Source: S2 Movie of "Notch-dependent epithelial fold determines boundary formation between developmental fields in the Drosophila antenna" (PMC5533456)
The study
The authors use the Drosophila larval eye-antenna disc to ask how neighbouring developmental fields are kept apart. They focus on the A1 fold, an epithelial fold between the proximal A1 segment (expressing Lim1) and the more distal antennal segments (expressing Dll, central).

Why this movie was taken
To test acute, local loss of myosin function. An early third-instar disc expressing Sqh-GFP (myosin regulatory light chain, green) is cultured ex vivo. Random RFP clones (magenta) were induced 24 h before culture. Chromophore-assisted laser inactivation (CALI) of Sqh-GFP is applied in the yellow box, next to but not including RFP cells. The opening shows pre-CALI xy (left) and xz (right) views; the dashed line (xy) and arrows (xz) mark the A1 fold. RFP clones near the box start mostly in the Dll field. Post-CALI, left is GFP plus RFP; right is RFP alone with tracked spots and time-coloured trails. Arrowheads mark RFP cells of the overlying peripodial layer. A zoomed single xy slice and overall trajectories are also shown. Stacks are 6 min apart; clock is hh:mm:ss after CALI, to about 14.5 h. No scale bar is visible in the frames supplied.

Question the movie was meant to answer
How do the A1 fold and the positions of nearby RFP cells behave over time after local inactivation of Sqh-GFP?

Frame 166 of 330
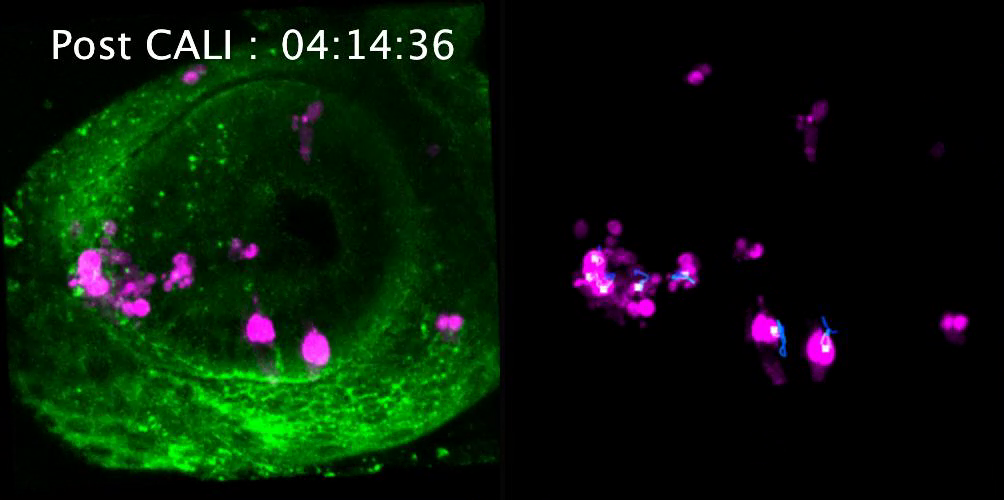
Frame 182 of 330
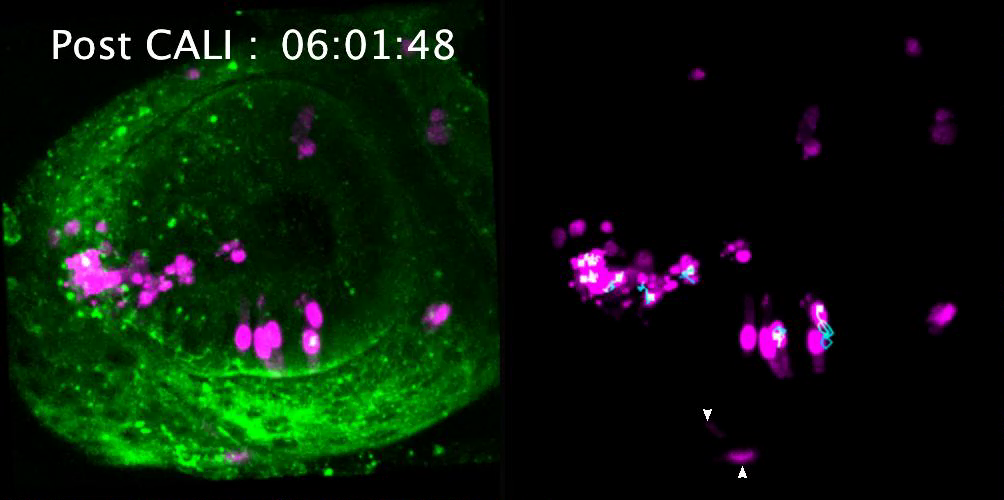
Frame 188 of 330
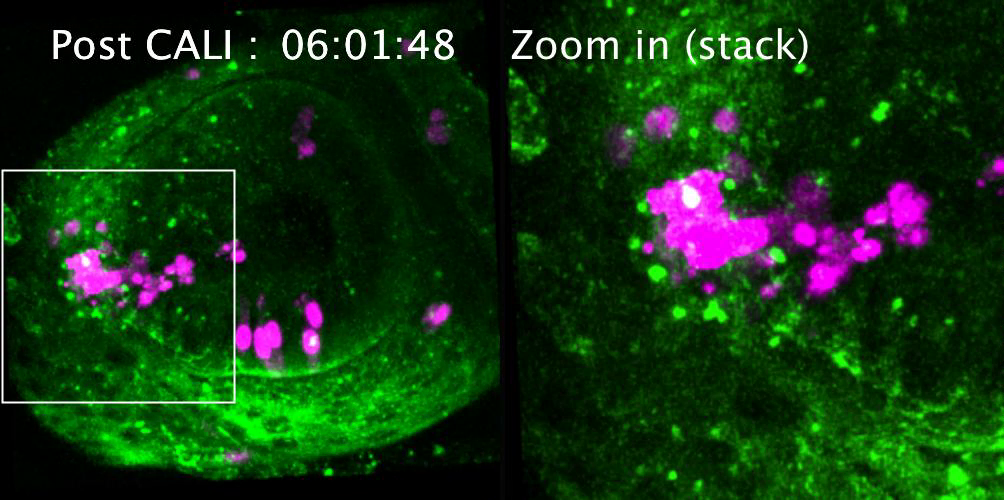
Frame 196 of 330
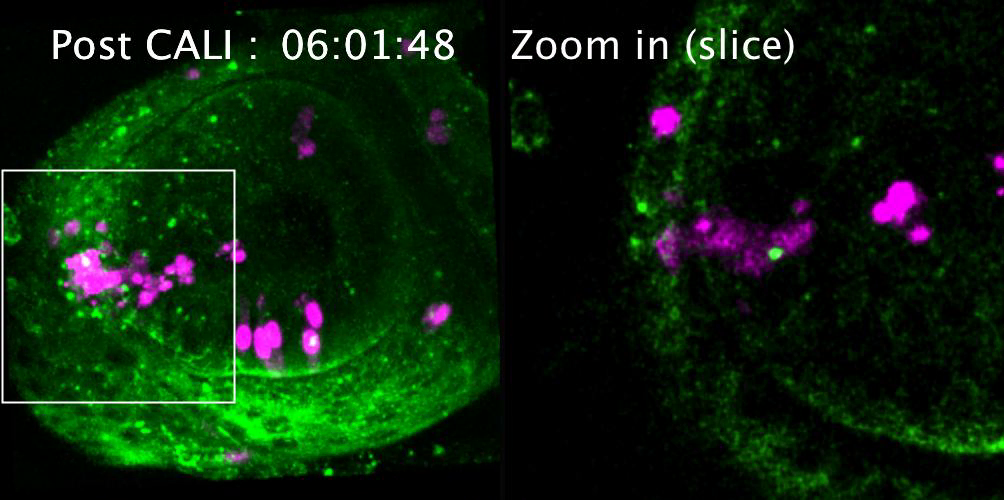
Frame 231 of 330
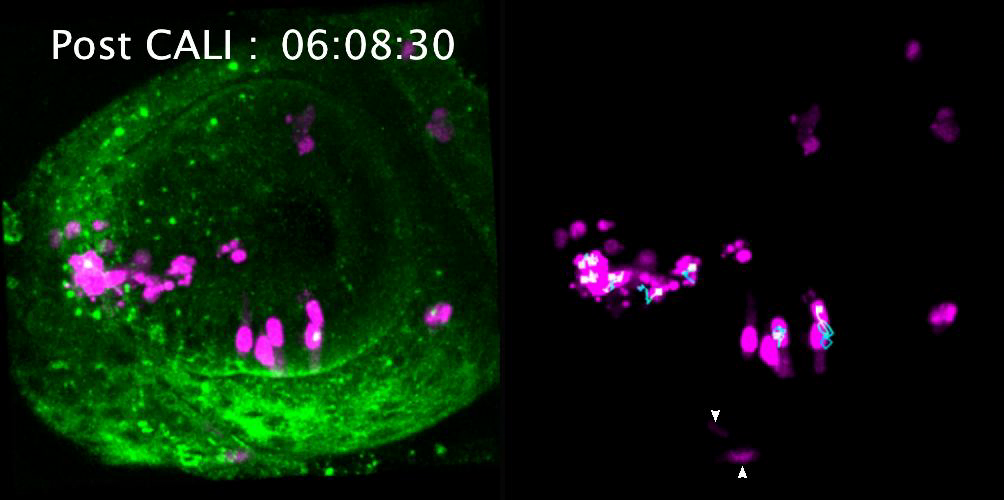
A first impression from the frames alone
The apparent invaders may be a dying clump expelled together rather than living cells mixing. Frames: the mass becomes lobed with many small round bodies. The two tracked bodies that cross are neighbours, end at similar distances and advance together at about 8:30-10:30, into a knot made mainly of round pieces. Smooth tapered RFP bodies remain on the Dll side. Inference: dying fragments could be pushed through or around a weakened fold, or be carried inside A1 cells that engulf them. Established: disc epithelial cells can extrude and engulf dying neighbours. This alternative would change what crossing means as a test of lineage separation.

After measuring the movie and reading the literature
Clone breaks up, but crossers are not pieces
In one laser-treated fly disc the marked cells beside a tissue fold start breaking into small round pieces during the hours when two of them are said to cross it, but the two followed cells lie in large bodies rather than in the pieces, and an untreated disc breaks up too without any crossing, so the idea that the crossers are debris is not supported, though not excluded.

The antennal fold separates Dll-expressing from Lim1-expressing cells. In this movie myosin is inactivated in a stretch of fold, and two RFP cells are reported to cross. The first reader proposed that the crossers are dying pieces.

What would settle it cannot be tested here: there is no caspase, membrane or nuclear label, no p35, and no section through the crossers. One relevant test could be run, and it went against the idea. At 20 of 20 track-mark positions read in nine frames, the underlying or nearest RFP body is over 4 um, including 8 of 8 during crossing. The late outer knot has 0 of 31 body-frames under 3 um. Since bodies merge in projection, this weakens the debris reading without excluding it.

The break-up itself is real in this one patch. It begins as smooth bodies and is beaded by 3-5 h; RFP maxima go from 11 to 20 at 3:14 and 24 at 5:15. At the outer edge, 1 of 7 body-frames are small early and 19 of 44 during crossing. Later, small bodies become fewer, and distant RFP breaks up too. The two tracks do step out together at 8:36-9:36 but do not end at equal distances.

The control matters most. In the single movie without CALI, RFP outside the compact clones goes from 2 of 8 to 10 of 15 small bodies, while the compact clones have none. No tracked cell crosses there; the legend reports 0 of 13. Break-up is thus neither specific to CALI nor sufficient for crossing. Clone-by-clone peak counts in that movie did not show it, so this part rests on sizes and on the images.

The source paper mentions small nuclei, but from 10 h, and uses that to set deterioration aside. Here small bodies overlap the crossing window. Its Dll evidence at the arrows is faint, and its cross-sections show peripodial cells. Even so, mutants and knockdowns support mixing of cells within the sheet with little cleaved caspase, so the main conclusion does not rest on this movie.

I favour two parallel events: stress breaks up some marked cells in cultured discs, and larger bodies at a weakened fold shift outward by about 3 um by 6 h. Death and mechanism are inference. Caspase in cultured eye-antenna discs at 12-18 h is known. What remains is a timing discrepancy in one disc: worth a caveat, not a new mechanism.

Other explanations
(1) The two crossers are dying pieces expelled or engulfed: about 15%. For: beads at the edge from about 2:40-3:14, dim RFP at the marks in one slice, very weak Dll at the arrows of Fig 5D. Against: 20 of 20 mark positions on bodies over 4 um; 0 of 31 outer-knot body-frames under 3 um; S3 breaks up with no crossing. Engulfment is untested.
(2) Fully intact cells mix and deterioration comes only after 10 h, as the paper says: about 15%. For: genetics, Dll claim, large bodies under the tracks. Against: small bodies appear before 6 h in the same patch.
(3) Projection, depth or drift makes a clump near a curved fold seem to cross: about 10%. For: 3-10 um is about the size of tissue drift, and the authors flag two peripodial cells that seemed to cross. Against: late frames show the visible fold between inner body and outer knot.
(4) Laser damage, not culture, starts the break-up near the box. For: patch rises earlier than distant RFP. Against: S3 breaks up by about 3:30-5 h without CALI. Overlaps with the others; not separable with one disc each.
(5) Cell division adds bodies: S3's compact clones go from 3 to 6 bodies with none small, so counts alone overstate fragmentation; small sizes do not fit division as well.

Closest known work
Nearest opened: PMC5042436 (the lab culture method; that it is ref 46 is inferred). Caspase-3 positive cells rise in cultured eye-antenna discs at 12 and 18 h. Same: decay in culture. Different: no CALI, no boundary; later than here. 
PMC5533456 (source, opened): small nuclei noted, dated from 10 h.
PMC3989595 (opened): induced massive death lets surviving cells cross wing-disc borders, via JNK; survivors cross, not pieces.
PMC4159298 (opened): cultured wing discs; no rapid caspase rise within 18 h.
PMC7718733, PMC4728319 (abstracts only): corpse clearance in wing discs and ovary; no lineage boundary.
What is left as new: only the earlier timing of the break-up, in one CALI disc, which overlaps the scored crossing. No re-examination of this experiment appeared in checks.

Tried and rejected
LoG blob sizing was dominated by sub-pixel maxima; it too showed a rise of bodies under 3.5 um (18 at frame 128, 36 at 175, 21 at 306) but no clean contrast. Replaced by DoG counts and watershed. S3 DoG counts clone by clone did NOT show the break-up seen by eye (central clone 2, 4, 6, then 2-3; two tracked clones flat), and counts in the compact clones rose 4 to 9-10; S3 break-up therefore rests on small-body sizes and images, with bodies in the compact clones as a negative comparison. Whole-frame registration was inconsistent, so no drift-corrected distance is claimed. Track recovery from squares missed many frames. Equal end distances of the pair: rejected. My first version gave the debris reading 0.27 before the test; lowered.

